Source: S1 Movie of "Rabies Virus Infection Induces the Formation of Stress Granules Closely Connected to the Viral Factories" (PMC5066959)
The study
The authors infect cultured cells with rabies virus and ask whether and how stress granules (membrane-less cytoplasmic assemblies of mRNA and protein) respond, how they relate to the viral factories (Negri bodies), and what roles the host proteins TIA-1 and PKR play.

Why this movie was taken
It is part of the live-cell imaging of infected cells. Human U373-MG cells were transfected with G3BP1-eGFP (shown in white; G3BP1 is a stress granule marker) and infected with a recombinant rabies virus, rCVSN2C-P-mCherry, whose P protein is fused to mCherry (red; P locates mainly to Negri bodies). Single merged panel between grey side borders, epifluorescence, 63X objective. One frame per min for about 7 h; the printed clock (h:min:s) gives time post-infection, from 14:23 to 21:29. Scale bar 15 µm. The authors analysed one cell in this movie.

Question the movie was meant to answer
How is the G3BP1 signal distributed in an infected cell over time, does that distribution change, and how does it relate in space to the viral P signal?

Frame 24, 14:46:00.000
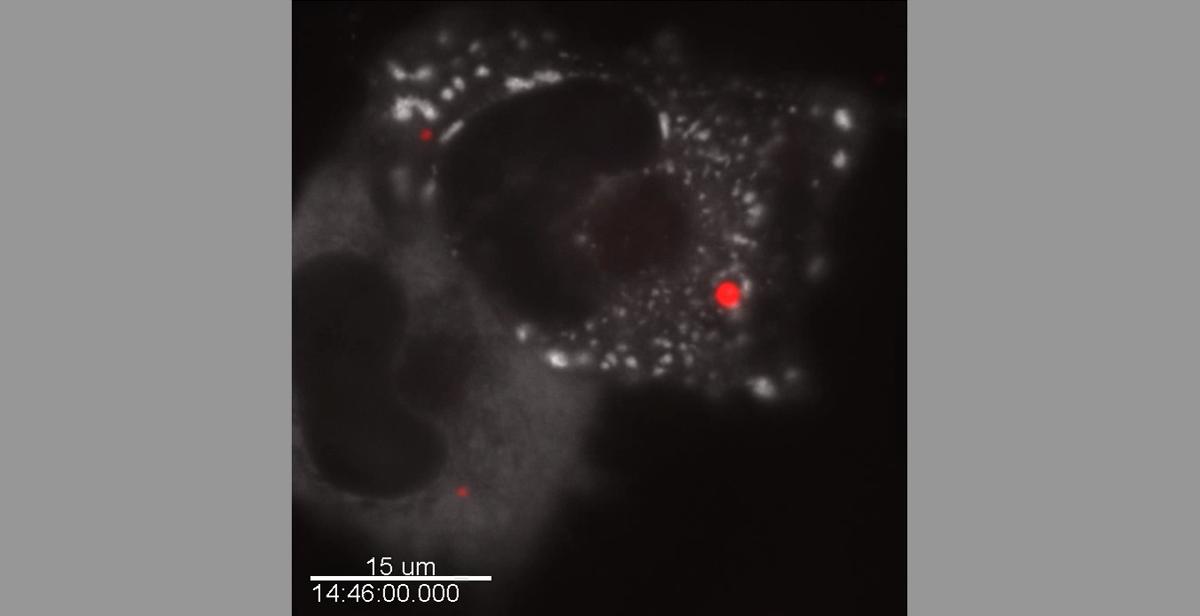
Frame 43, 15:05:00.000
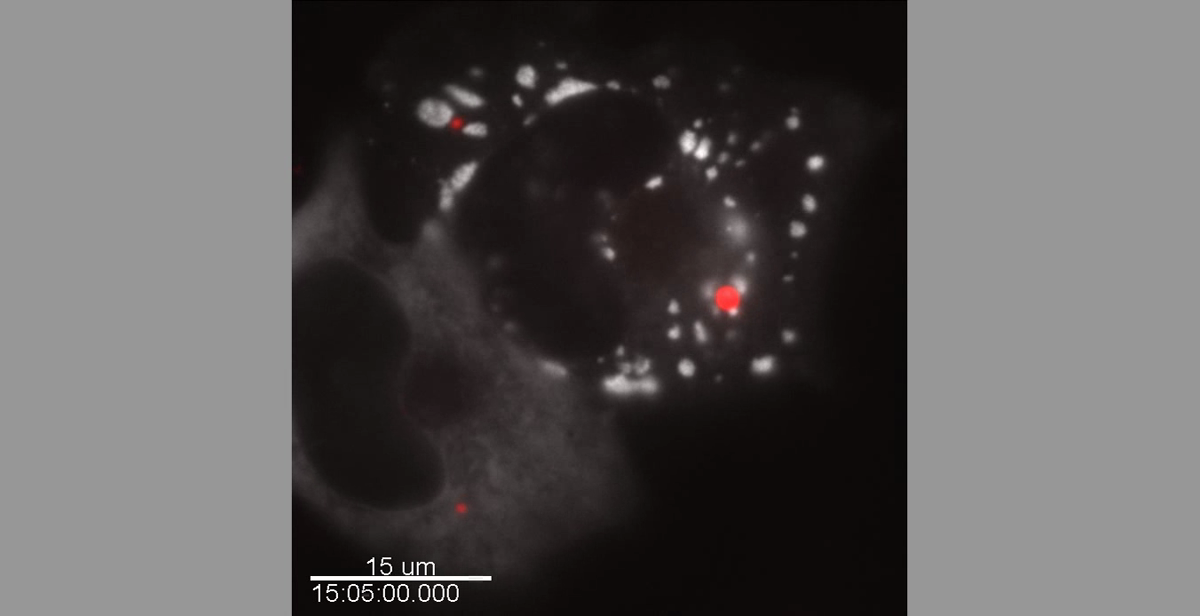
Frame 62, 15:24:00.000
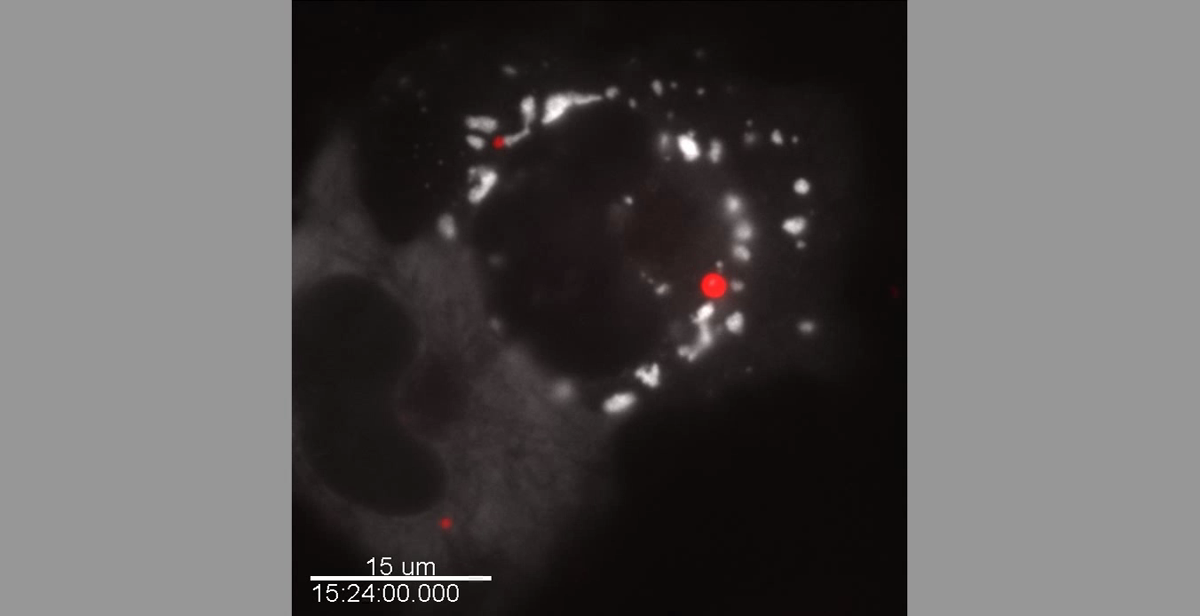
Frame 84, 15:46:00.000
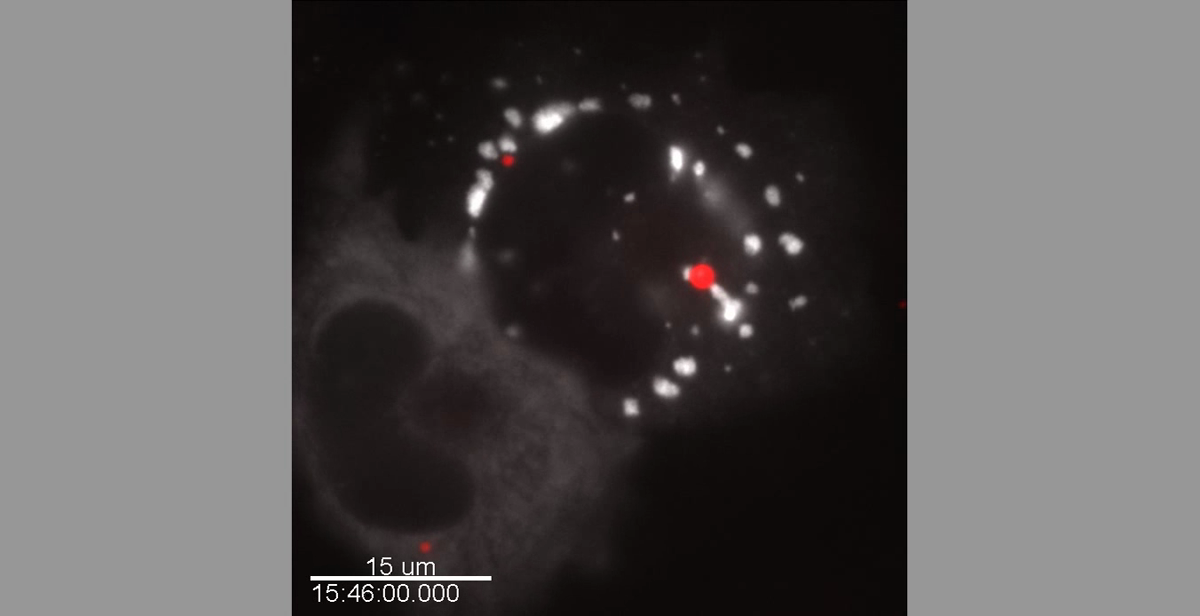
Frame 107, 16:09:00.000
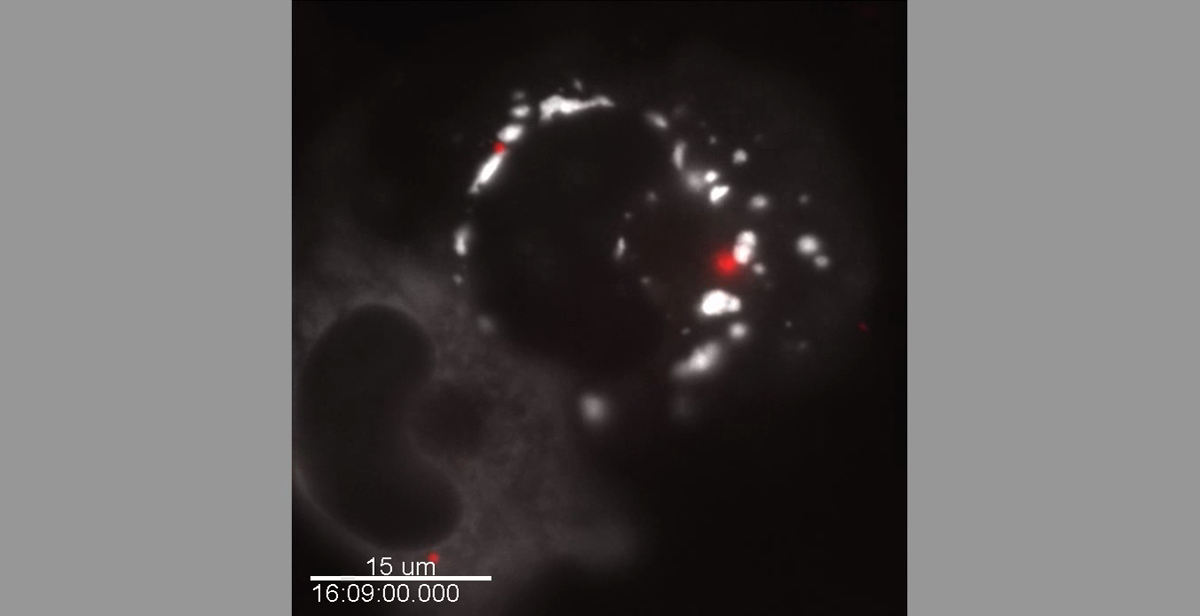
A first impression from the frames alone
The two P-rich bodies of one cell converge around the nucleus over about 7 h. Seen: the small P focus starts on the opposite side of the nucleus from the main body. Rough contact-sheet distances fall from about 28 µm (14:46) to 21 (16:09), 17 (18:11), 15 (20:11), 8 (21:02) and about 6 µm (21:29). Relative to the granule-free zone, the small focus travels along the upper edge while the main body shifts from lower to upper side, so they appear to move in opposite senses. Rigid rotation of nucleus or cell would not bring them together. The notes give the steps but not this net trend. Inference: shared focusing by microtubule transport, flow toward one cell pole, or squeezing of cytoplasm to one side; a later fusion would be possible. One pair could converge by chance.

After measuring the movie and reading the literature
Two viral factories drift together as cell reshapes
In one rabies-infected cell, a large and a small viral factory that began on opposite sides of the nucleus came close together over seven hours without fusing, partly because the whole contents of the cell drew together; what drove the rest is not known.

Cause cannot be tested here: the movie has no cytoskeletal marker and no drug, and the claim rests on one pair in one cell.

What is seen. Rabies virus makes P-rich factories in the cytoplasm. This cell holds one large Negri body and one small P focus on opposite sides of the nucleus. Tracking in nearly every frame without an identity jump shows the gap falling from 28.4 µm at 14:46 to 6.4 µm at 21:29. Around the nucleus the large body turns by about +71° and the small one by -85°, each ±9°, which rigid rotation cannot do. They do not fuse, and the small focus is out of focus at the end. The approach has a fast first hour, about five slow hours and a fast last step.

What it may mean. In the first step the left arm pulls in and the nucleus changes shape. Stress granules act as internal controls: 20 of 23 distant granule pairs also close, and 11 of 23 close at least as much as the P pair. So the first step needs no special transport of viral bodies. In the last step a tail is drawn in with its granule, and granules again move inward as a group (permutation p=0.010). But here 0 of 3 trackable granule pairs close as much as the P pair, and the small focus outruns a granule that began behind it. Between the steps granules show no inward pattern, and local granule drift predicts only part of either body's path. Cell reshaping is thus likely for the first step and unproven for the rest. Microtubule gathering remains possible, although the small focus moves no more persistently than granules do. Chance is open too: the trend is significant at 20-30 min sampling but not at 60 min.

Other pairs. In S2 two of four pairs close, one apparently merging, and two stay near 30 µm; the neighbour's pair in S1 approaches and separates. With this pair, three of six end closer. It is not a rule.

In print. The source paper's Fig 4A stops at 18:43, before the last step; Figs 3, 6 and S1 are stills, and the text read says nothing of P-body convergence. The nearest paper, PMC5498545, reports fusion of Negri bodies on contact with the same virus; passive carriage is known for VSV bodies (PMC10939199). What is left is a single, modest new case of known behaviour.

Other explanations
1. Independent wandering plus chance, about 30%. For: one post hoc pair; 3 of 6 pairs do not end closer; not significant at 60 min; between steps the small focus has MSD exponents 0.92 and 0.90, like granules (medians 1.04, 0.90). Against: 15/20 falling steps, opposite senses.
2. Active microtubule gathering toward the juxtanuclear zone, about 20%. For: in step 2 small P outruns granules; it finishes on the side of that zone. Against: no directed signature of its own: exponent 1.42 in step 1 is within the granule range (IQR 1.04-1.56), 1.13 in step 2 likewise (0.93-1.19). One-minute frames could miss short runs.
3. Attraction between the bodies, under 5%: separation levels near 6.5 µm.
4. Rigid rotation alone: rejected, opposite senses.
5. Tracking or drift: rejected, continuous tracks and a drift-free distance. Defocus affects the last value.

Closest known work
PMC5498545 (passages opened), nearest: same recombinant virus; Negri bodies are liquid and fuse on contact; nocodazole leaves one larger body; ejected RNPs travel on microtubules. Same: viral bodies in a cell meet. Differs: seconds-scale fusion, BSR cells; no hours-long approach of two established bodies or shared motion with granules in the passages read. That shared motion in one cell is all that is left as new.
PMC10939199 (passages opened): VSV inclusion bodies are carried by moving actin-based traps. Same: passive carriage. Differs: random, subsecond scale, another virus.
PMC11125917 (review, passages opened): rotavirus viroplasms coalesce and gather near the nucleus, dependent on microtubules. Same: convergence. Differs: another virus, many bodies.
PMC5066959: source, see above.

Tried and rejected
Steady decline: rejected, it is stepped. Granule flow as the full account: rejected. A strictly ordered tail-to-front gradient, claimed in my first draft: withdrawn, small P and upper-left granule are out of order. Nucleus and main body turning as a unit, also in the draft: withdrawn. 20-min velocity match with local granules: small 0.57, p=0.011; main 0.39, p=0.10. S2 A-B tracks collapsed onto one body near the end and were replaced by per-frame blobs. Third P spot: tracking failed.

